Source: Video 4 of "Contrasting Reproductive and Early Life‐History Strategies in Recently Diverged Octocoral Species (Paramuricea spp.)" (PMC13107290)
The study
The authors kept colonies of two colour morphs (yellow and purple) of Atlantic Paramuricea sp., taken as fishing bycatch off Cape St. Vincent, southern Portugal, in separate aquaria at 15-16°C. They followed gamete release, embryos, larval shape, movement and settlement to ask whether the morphs are reproductively isolated.

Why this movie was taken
It is part of the description of larval behaviour at different ages in each morph. It shows the purple morph at 4 days old, reared at 16°C in gently aerated seawater. The view is a single panel in ordinary light, with no stain or fluorescent marker; the reddish-brown body is a larva. The pale diagonal band and the background are not identified in the paper. The printed scale bar reads "200pixel", with no physical length. No clock is printed, and frame interval and playback speed are not stated; many frames are repeats (about 488 distinct of 2436). The exact camera set-up for this clip is not stated.

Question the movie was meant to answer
Does a purple-morph larva of this age move, and if so how, where and with what changes in body shape?

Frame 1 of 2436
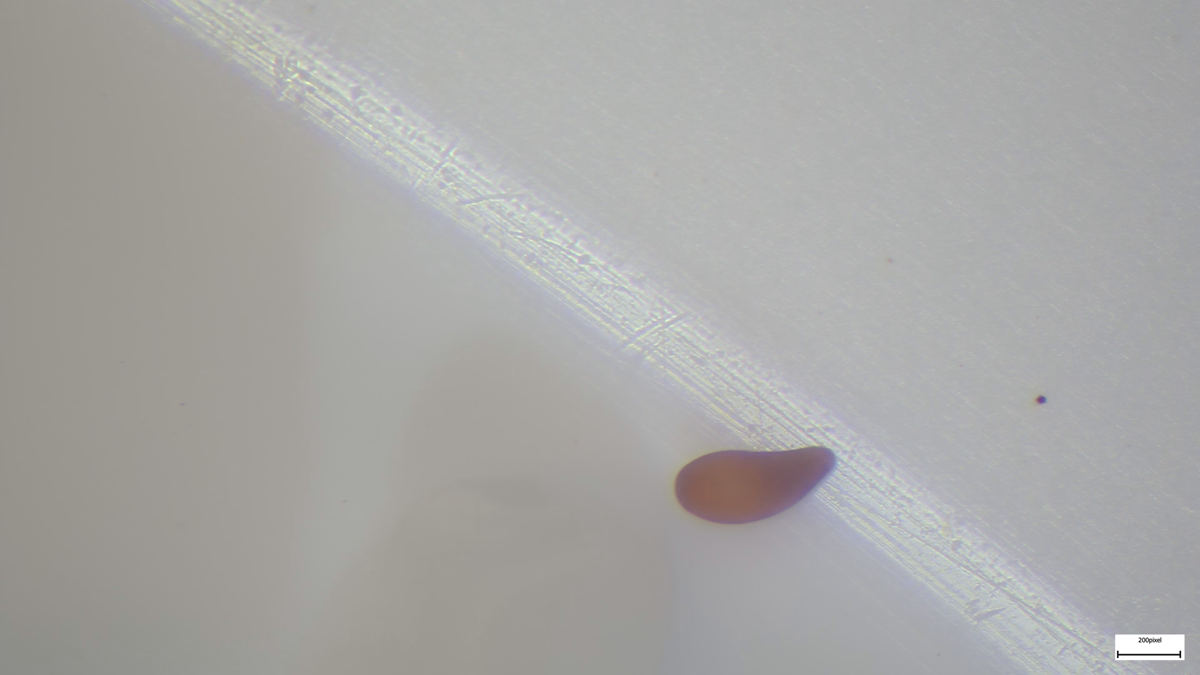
The animal is a single planula, the non-feeding dispersal stage of this octocoral, and at four days it has an elongated body axis but no visible polyp features such as tentacles. In other octocorals, a planula has an outer ciliated epithelium, a thin mesoglea and an inner endodermal mass rich in maternal yolk and lipid. Beating cilia drive gliding or swimming, usually with the aboral pole leading, while contractile epithelial cells bend, stretch or shorten the body. The aboral pole also carries sensory cells that probe surfaces before attachment. Yolk fuels all this, so dense reserves probably explain why the body here is opaque, and its lipid also affects buoyancy.

The movie asks whether a purple-morph larva of this age moves, where it goes and how its shape changes, traits that bear on dispersal and settlement and can be compared with the yellow morph.

At the start the larva is a smooth teardrop, with one broad, rounded end tapering to a narrow, slightly curved tip that overlaps the scratched band. This asymmetry shows clear polarity, and the curve may reflect active bending. The broad end is probably aboral, but no mouth is visible to confirm it. Cilia are not resolved, and one frame cannot show whether it is swimming, gliding or attached.

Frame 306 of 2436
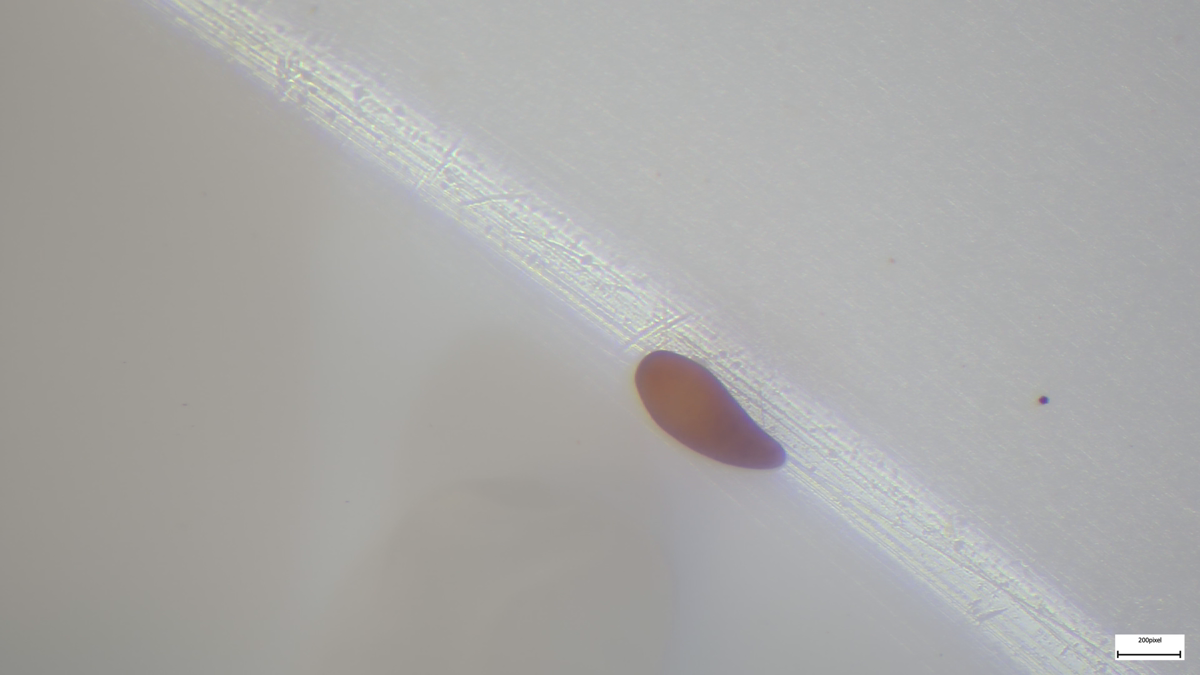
The larva is travelling under its own power, broad end first, and steering as it goes. Its body advances by roughly half a length while its axis swings nearly 50°, ending almost parallel to the scratched band. The broad end sweeps through a wide arc and the narrow tip trails with a smaller shift. The nearby speck and the scratches hold still, which argues against stage movement, though a weak current could still contribute. Leading with the broad end strengthens the view that it is the aboral, sensory pole.

Cilia probably supply the thrust, since the body glides smoothly with no travelling squeeze or inchworm shortening. Uneven beating on the two flanks, or the body bend, could turn it. The concave flank stays toward the band, but its curve eases by about a third, and the visible length grows steadily by about 7% with almost no change in width. Relaxing contractile cells could do this, although a tilted body levelling out, or the start of a slow roll, would look similar. Aligning with the band may be surface-following, or simple deflection if the band is a physical edge.

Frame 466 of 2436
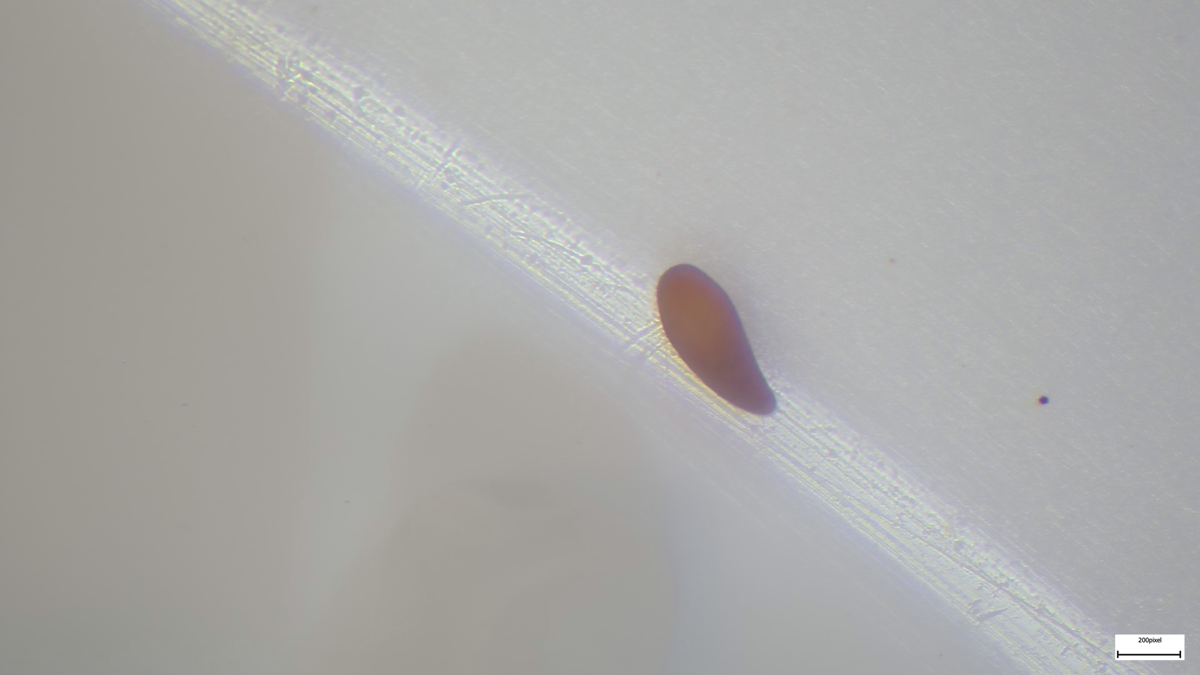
The larva keeps gliding but turns off its course along the band and crosses it, so the earlier surface-following was brief, and the band is not a wall to it at this depth. The broad end leads, swinging about 20° while the narrow tip barely moves; the tip then follows, and the whole body advances faster. Net travel is a little under half a body length, leaving the broad end beyond the band and the tip still over it.

The turn is toward the concave flank, which fits a held bend acting as a rudder, though uneven ciliary beating would look the same. The path runs oblique to the long axis, so the body also slips sideways, through asymmetric thrust or a weak current. Length and outline hardly change, again favouring cilia over muscular crawling. A soft shadow appears beside the body as it crosses, suggesting it is probably swimming just above the surface and not attached.

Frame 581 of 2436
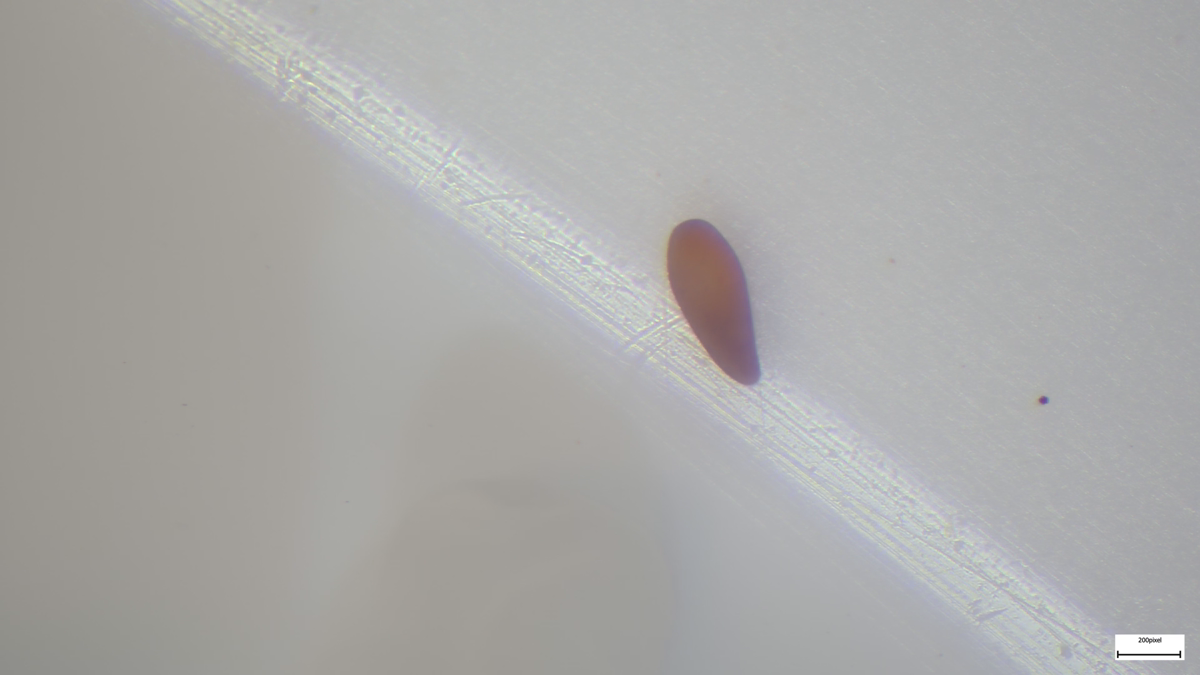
The larva keeps swimming away from the band, broad end first, while its turn fades and its body straightens. It advances a little under a quarter of a body length and swings roughly 12° in the same direction as before, with most of the swing early on. Over the same period the concave flank flattens and the bend falls to about a quarter of its starting value, while the end-to-end length stays the same. Relaxation of contractile cells on that flank would explain this, and the paired easing of bend and turn supports the rudder idea, although a slow roll could also hide the curve.

The broad end does nearly all the sideways swinging; the narrow tip simply follows forward, so the body turns about a point near its tip. Uneven ciliary thrust along the flanks, or light drag at the tip, could produce that. The path still runs about 30° off the axis, so sideways slip persists. No squeezing wave passes along the body, and the tip slides over the band, with no sign of attachment.

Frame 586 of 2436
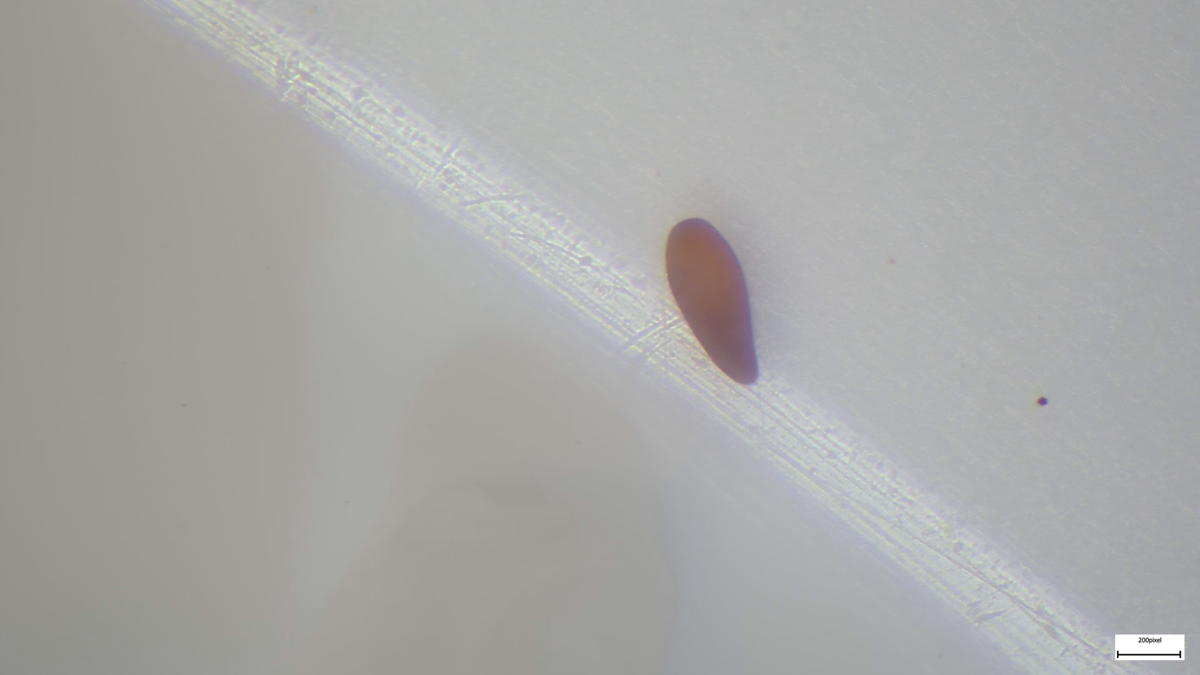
The larva shows no resolvable change over this very short interval, which spans perhaps a single new picture given the many repeats. Its outline shifts by only about 1% of a body length, and the nearby speck and the scratches shift by a similar small amount, so most or all of that is the view moving and not the animal swimming. Its axis, length and slight remaining bend all hold.

This is too brief to show whether it has paused or is still gliding slowly. It does show that the contractile cells produced no sudden twitch or shortening, and that the body keeps its straightened teardrop form. That steady posture fits slow ciliary propulsion with low, sustained muscle tone, but it is weak evidence because the cilia themselves are not visible. The tip still overlies the band, and nothing new suggests attachment.

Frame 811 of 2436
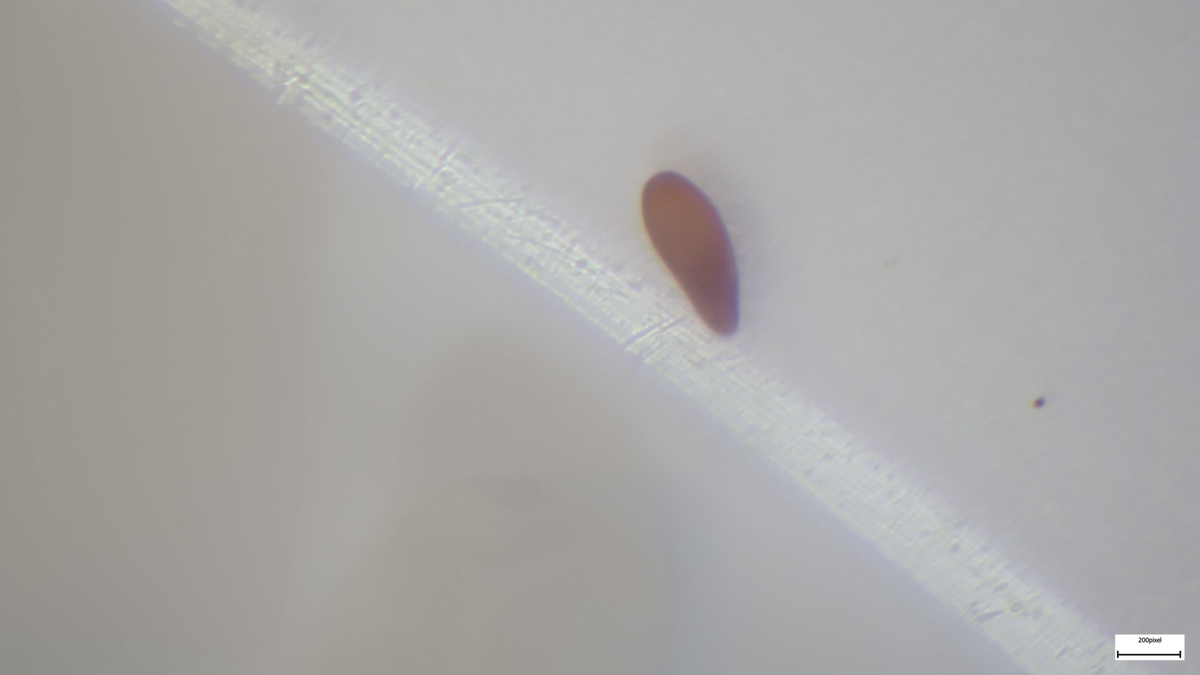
The larva keeps gliding broad end first on a slow, nearly straight run, and during it both its bend and its turn change sides. The flank that was hollow since the start goes straight early in the run, and the opposite flank, facing the band, becomes the slightly hollow one. The axis first stops turning, then swings about 5° the other way, mostly late and toward the newly hollow flank. The turn thus follows the bend after a short delay. Either contractile cells relaxed on one side and shortened on the other, or a slow roll about the long axis is carrying a fixed bend round.

The larva covers roughly 0.3 of a body length in small, steady increments, so it had not stopped, and its tip reaches the band's margin. Its path lies within about 10° of its axis, so the earlier sideways slip has largely gone, as more balanced ciliary beating or a weaker current would explain. Body length holds, with no squeezing that could drive travel.

At the end the scratches and speck lose focus sharply and the larva's outline softens less. That hints at a different depth but does not show that it has risen.

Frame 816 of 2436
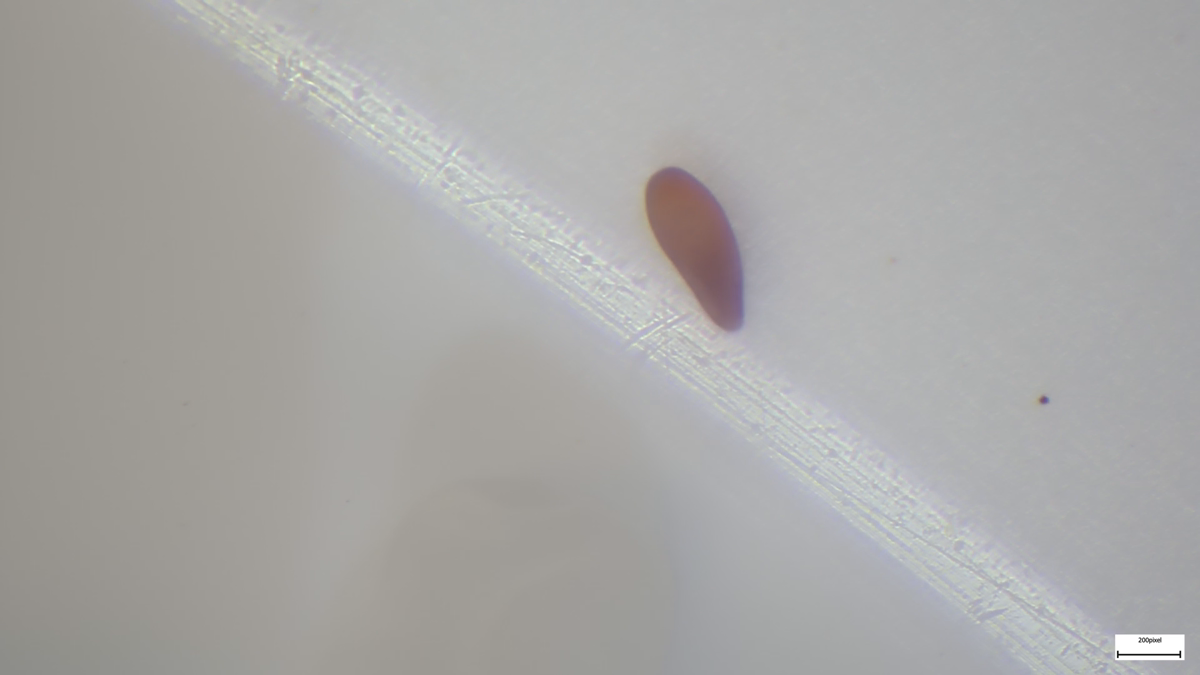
The larva makes no resolvable progress over this very short interval. Its body shifts by about 3–4% of its length, but the speck and the scratches shift almost as far in the same direction, so nearly all of that is the view moving. The remaining 1% or less is about what its recent slow glide would give, so it cannot separate gliding from a pause. Its axis, length and mild bend hold, so its contractile cells produced no visible twitch or shortening, and its tip still lies at the band's margin.

The scratches and speck return to sharp focus, and the larva's outline sharpens a little with them. This weakens the previous note's depth argument: the focus was changing, and a thick, opaque body with a smooth edge may tolerate that better than fine scratches do. The larva may therefore lie very close to the surface. Its earlier glide still argues against firm attachment, but these frames cannot distinguish swimming just above the surface from ciliary gliding along it.

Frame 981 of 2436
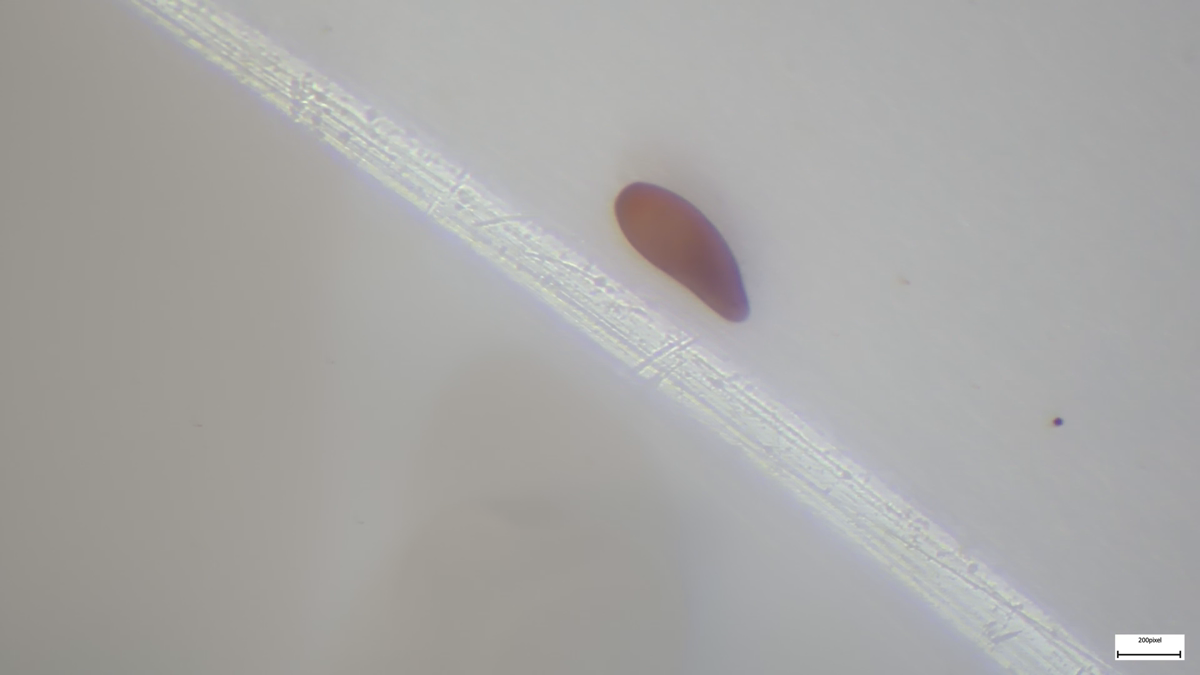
The larva is now turning steadily in the opposite direction to its opening turn while it keeps up a slow glide. Measured against the scratches, its axis swings about 19° at an even rate, and its centre advances about a fifth of a body length, close to its earlier pace. The broad end sweeps toward the band, while the narrow tip draws forward clear of the band's margin. The progress rules out a lasting stop at the last note.

The turn is toward the newly hollow flank, which deepens as the opposite flank bows out. Bend and turn have therefore changed sides together, which supports a link between them better than the earlier one-sided turn did. Contractile cells on the inner side may be tightening the bend, or a slow roll may be bringing a fixed bend into profile; uneven ciliary beating could turn the body as well. End-to-end length holds, so crawling by contraction is unlikely.

The body nears parallel with the band without visibly touching it, so physical deflection is unlikely here. A reversed turn also argues against a fixed one-way swimming bias.

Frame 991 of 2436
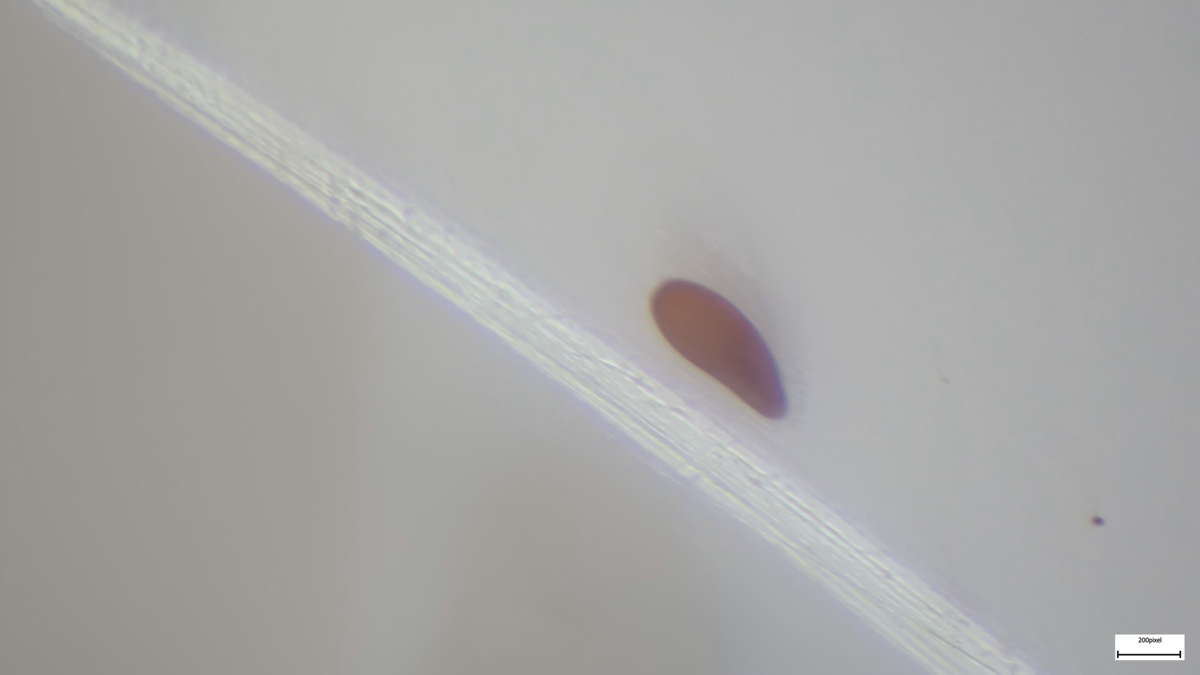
The larva's own movement is too small to judge over this short interval. Its body shifts by about 0.6 of a length, but the nearby speck and the scratches shift almost identically, so this is the view moving, and only 1–2% of a body length is left over, directed toward the broad end. That is what its previous slow glide would give, so nothing shows that it has slowed. The axis stays within about 1° and body length holds; the earlier turn would have added only about 1°, so whether it continues is unclear. The bend is kept, with the concave flank at most slightly more hollow, which changing focus could produce.

A soft shadow, displaced beyond the broad end and convex flank, becomes clearer as the focus changes. It probably falls on a surface below, which fits a larva with a small gap beneath it. Faint wisps in the same place could be shed mucus, but marks or debris at another depth are equally plausible.

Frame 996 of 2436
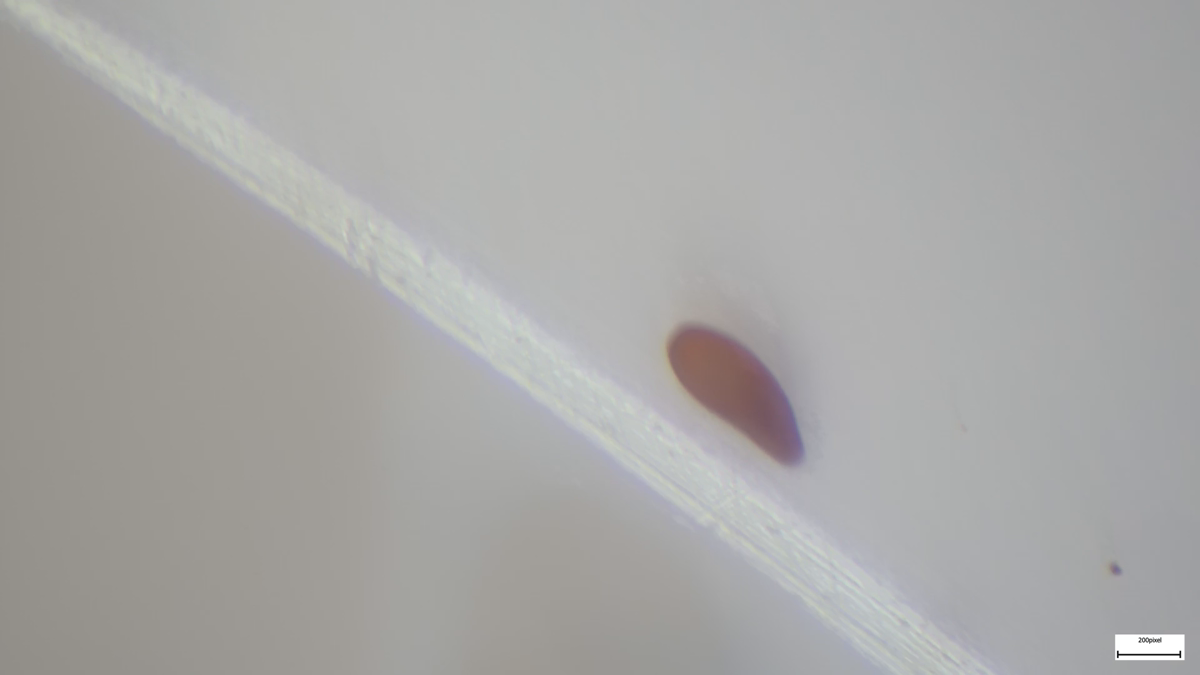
The larva makes almost no measurable headway, and its contractile cells hold the same mild bend, with no twitch or squeezing wave. Its body shifts by about a quarter of a length, but the nearby speck and the marks in the band shift almost equally, so nearly all of that is the view moving. The remainder is only about 2–3% of a body length, directed toward the broad end. That would fit continued slow ciliary gliding, but it is close to the measurement limit. The axis stays within a degree or two, so no resumed turn is detectable.

The larva remains beside the band without visible contact or sign of attachment. Its displaced shadow persists, still consistent with a small gap beneath it, while the faint wisps near the broad end fade as the band's scratches lose focus. This slightly favours surface marks over shed mucus, without settling it.

